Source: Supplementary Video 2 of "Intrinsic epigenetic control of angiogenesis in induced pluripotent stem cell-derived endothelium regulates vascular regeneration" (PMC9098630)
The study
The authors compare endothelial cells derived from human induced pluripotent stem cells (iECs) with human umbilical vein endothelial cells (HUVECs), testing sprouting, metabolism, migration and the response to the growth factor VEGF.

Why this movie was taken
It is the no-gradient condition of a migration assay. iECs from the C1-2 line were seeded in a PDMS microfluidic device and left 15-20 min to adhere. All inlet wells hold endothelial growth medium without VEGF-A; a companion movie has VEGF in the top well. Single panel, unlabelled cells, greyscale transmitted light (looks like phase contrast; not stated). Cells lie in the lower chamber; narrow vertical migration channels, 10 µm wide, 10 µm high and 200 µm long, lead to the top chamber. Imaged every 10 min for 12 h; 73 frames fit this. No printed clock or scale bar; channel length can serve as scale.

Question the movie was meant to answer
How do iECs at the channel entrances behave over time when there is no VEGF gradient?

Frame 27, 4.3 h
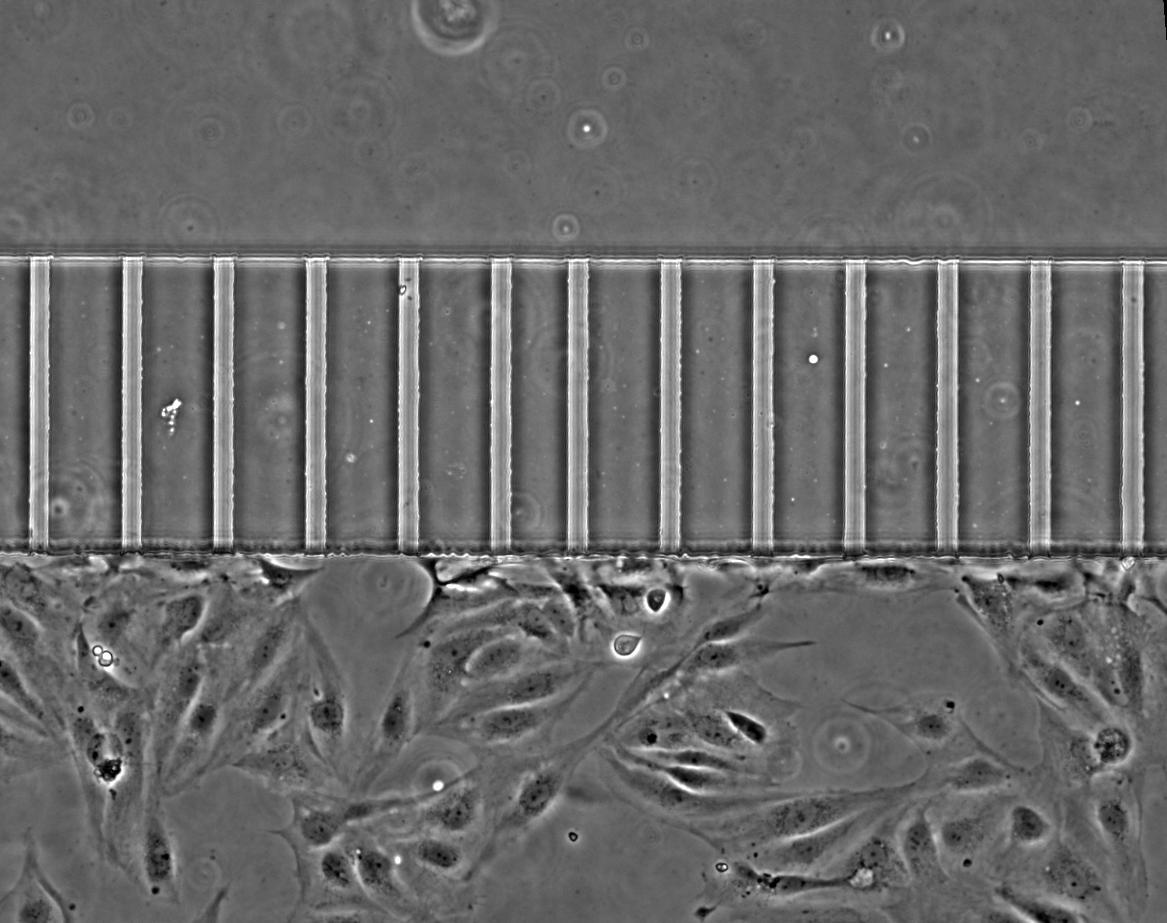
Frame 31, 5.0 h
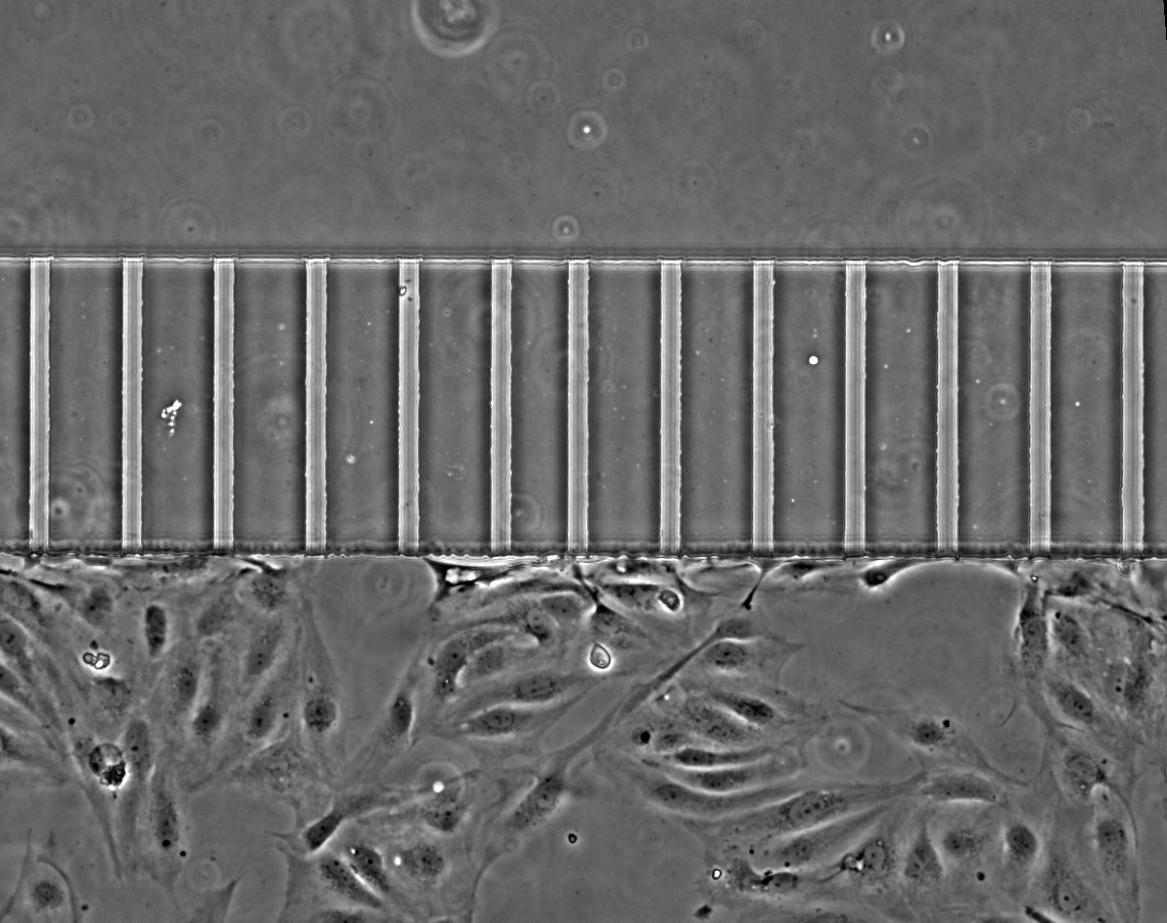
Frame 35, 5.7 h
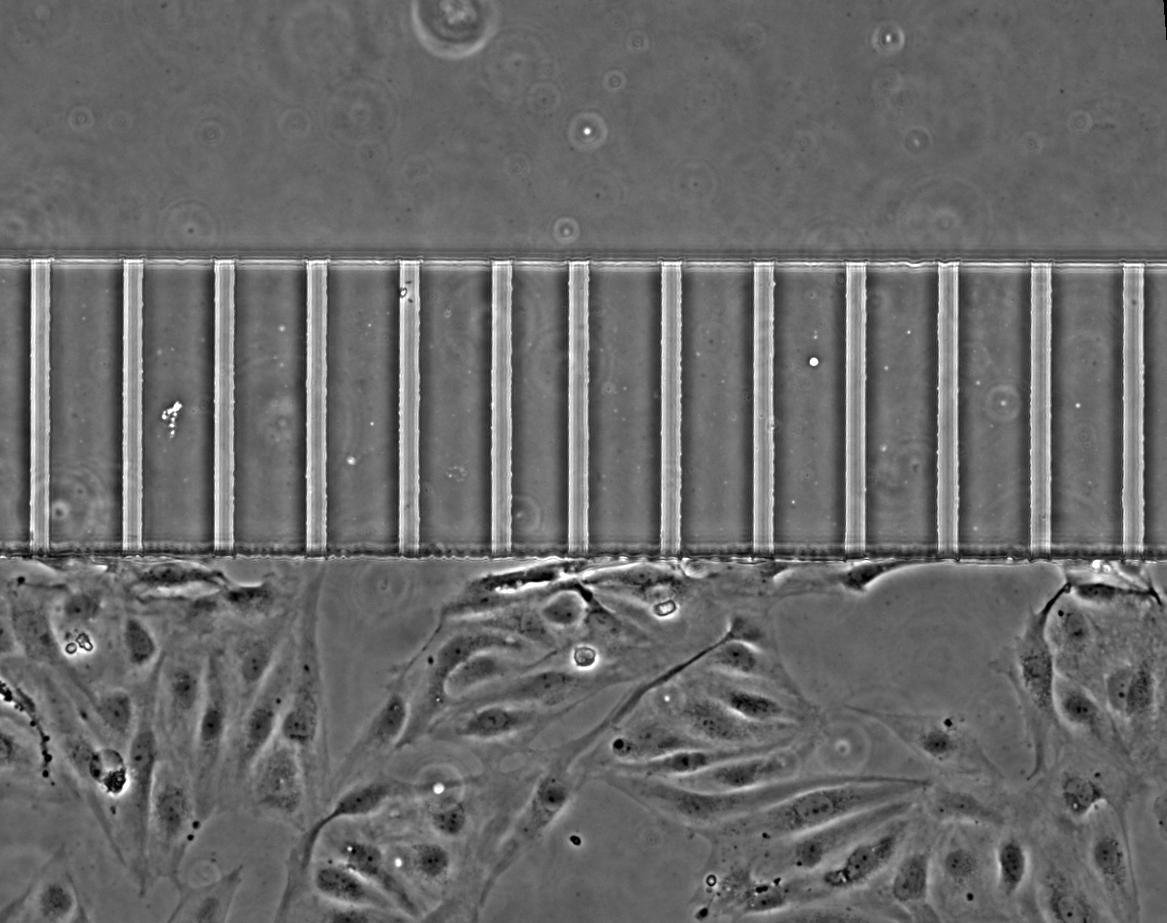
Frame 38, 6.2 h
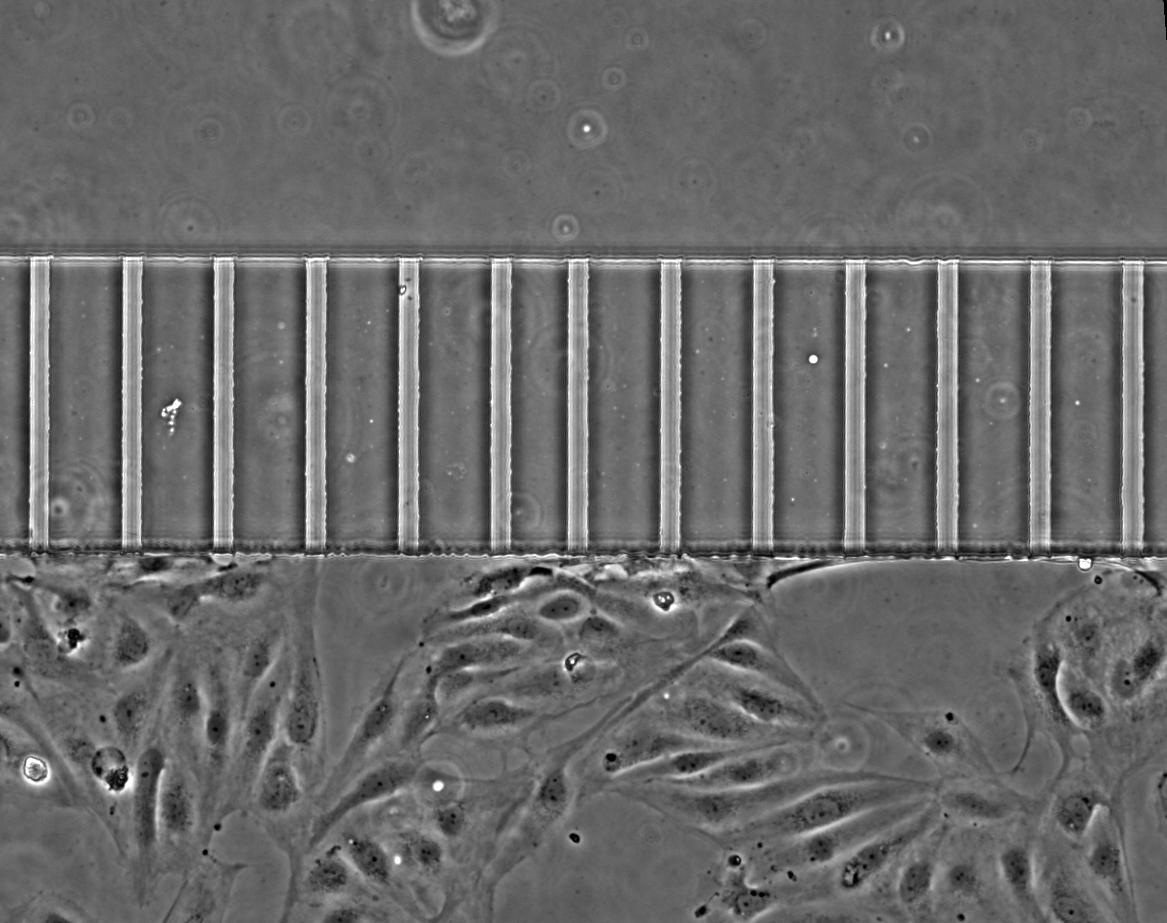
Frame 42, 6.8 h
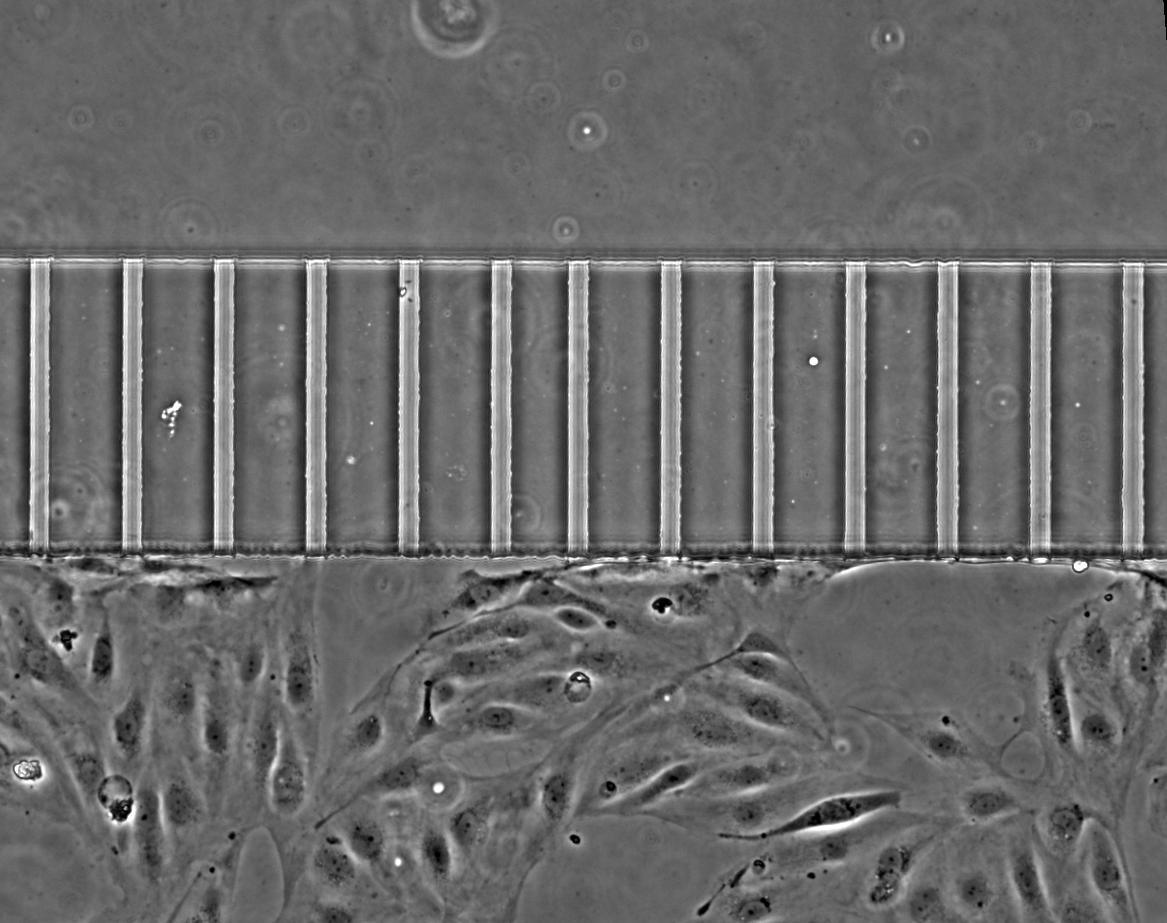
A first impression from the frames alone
Two orientation domains form, and the lasting bare wedge sits at their boundary. Frames: broad, irregularly oriented cells become locally parallel spindles. The left group points toward the barrier while the middle and right cells lie nearly along it. The opening at the barrier between them survives from about 1.7 h to 12.0 h, although holes elsewhere close within an hour or two. Established: elongated cells in culture can form nematic domains, whose mismatched boundaries concentrate stress or voids. Inference: the wedge persists because the two domains pull in different directions, not because cells cannot move there. The coincidence is one example, and the gap began before alignment was strong, so the gap may instead have set the alignment.

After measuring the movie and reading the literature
A lasting gap was there before cells aligned
A bare wedge between two differently oriented groups of stem-cell-derived blood-vessel cells lasted all 12 hours, but it was there before the cells aligned, and across 17 gaps in two films gaps did not lie at mismatched places more often than chance.

The claim that mismatched cell groups keep gaps open was tested by counting, and the count does not support it. Of 17 gaps tracked for about ten frames or more in the two movies, 5 lay in places of unusually low orientation order, where about 4 would by chance; the wedge itself was average by this measure. The tests of cause - traction, myosin or ROCK inhibition, reseeding the floor - cannot be run on these movies.

What is seen is simpler. Freshly seeded iPSC-derived endothelial cells spread, crowd and become spindles. The left group turns until almost perpendicular to the channel wall while the middle group lies along it. Their mismatch rises from 16-32 degrees in the first 4 h to 67-88 degrees after 6 h. A bare wedge at the wall separates them to the last frame.

The wedge is already bare in the first frame, about 4 h before the mismatch is strong, so the mismatch did not create it. Nor is it the only lasting gap. Three others last 6 h, 9.5 h and essentially the whole movie. The largest, on the right, also lies between groups 66-88 degrees apart, yet shrinks almost to nothing.

The cells beside the wedge drift slowly away from it after 6 h (+2.2 micrometres per hour), whereas flow late in the movie is inward around the two other holes measured. That agrees with their fates in 3 of 3 holes but nearly restates them, and the wedge's value is within the range of random places, at the 80th and 86th percentiles. The left edge also withdraws over floor once covered by a thin cell, so a repellent patch cannot explain the whole wedge. A narrow core was never seen covered and may be unfit for adhesion.

In the VEGF movie one gap did open in a covered patch where groups had been mismatched by 75-81 degrees for about 2.5 h, and it was covered again by the end. That single event fits 'mismatch first', and also shows that such a gap heals.

The paper reports channel entry and velocity; Fig. 2d shows the wedge unmarked. The nearest opened paper, PMC13469578, describes holes at nematic defects in epithelial sheets and models. What remains new is one wedge older than its boundary and one transient gap, in one cell line.

I conclude that this is most likely an ordinary seeding gap with alignment developing around it. Many more fields, with flank flow and mismatch measured before a gap opens, would be needed to revive the original idea.

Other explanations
1. Mismatch with opposed pulling keeps the gap open (0.1 as main cause). Against: 5 of 17 gaps at low order, about chance; the gap precedes mismatch; the right hole with 66-88 deg mismatch shrank; gap A closed. For: flanks 67-88 deg apart after frame 37 and a weak outward drift; bare pixels lie in lower order than covered ones (0.42-0.54 against 0.60-0.74 here), but that count is pixel-wise, correlated and circular because rims bend cells.

2. A non-adhesive or dirty patch (0.2). For: a core was never seen covered; near y=610 the left edge never passes x=367 nor the right edge x=377, a conservative strip. Against: the margins were occupied and then vacated. Needs reseeding, cannot be run.

3. Too few cells alone (0.1). Bare share falls from 0.179 to 0.035 of the chamber while the wedge does not shrink, so scarcity alone does not explain why this one stays.

4. Drift, focus, display: rejected.

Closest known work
Nearest opened: PMC13469578 (passages), a model of holes in cell sheets, citing MDCK experiments (Sonam et al. 2023) where holes correlate with nematic defects on soft gels. Same: nematic order, transient and lasting holes. Differs: confluent start, holes follow defects; here the gap came first. Sonam et al. (PMC7614076) could not be opened.

PMC10372565 (passages): fibroblast density low at imposed -1 defects. Differs: no lasting void.

PMC6497229 (passages): HUVEC gaps open and reseal at cell vertices. Differs: single-cell scale, no domains.

PMC12527913 (passages): epithelial gap edges; microtubules bundle parallel to concave edges and perpendicular to convex ones. Same: edge shape orients structures within cells. Differs: MDCK, intracellular.

What is left as new: one iPSC-endothelial wedge older than its boundary, and one VEGF-movie gap opening at a boundary that preceded it. Neither shows a new rule.

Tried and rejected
My own first title, that gaps sit where misaligned groups meet: dropped after counting 5 of 17 against about 4 by chance. My own emphasis on diverging flanks: reduced, 80th-86th percentile of random places. Two order measures disagree on gap A before opening (smoothed map 24th-33rd percentile; zone measure 8th), so neither is pressed. At the wedge the smoothed map gave the 4th-38th percentile from frame 9 on, the zone measure the 49th at mid-life. Pixels about to open had only slightly lower order than covered ones. First mask too permissive; first orientation map ran out of memory; the edge trace near y=650 failed at frame 73. Drift, focus and repeated frames rejected. Optical flow was not hand-checked against single cells.

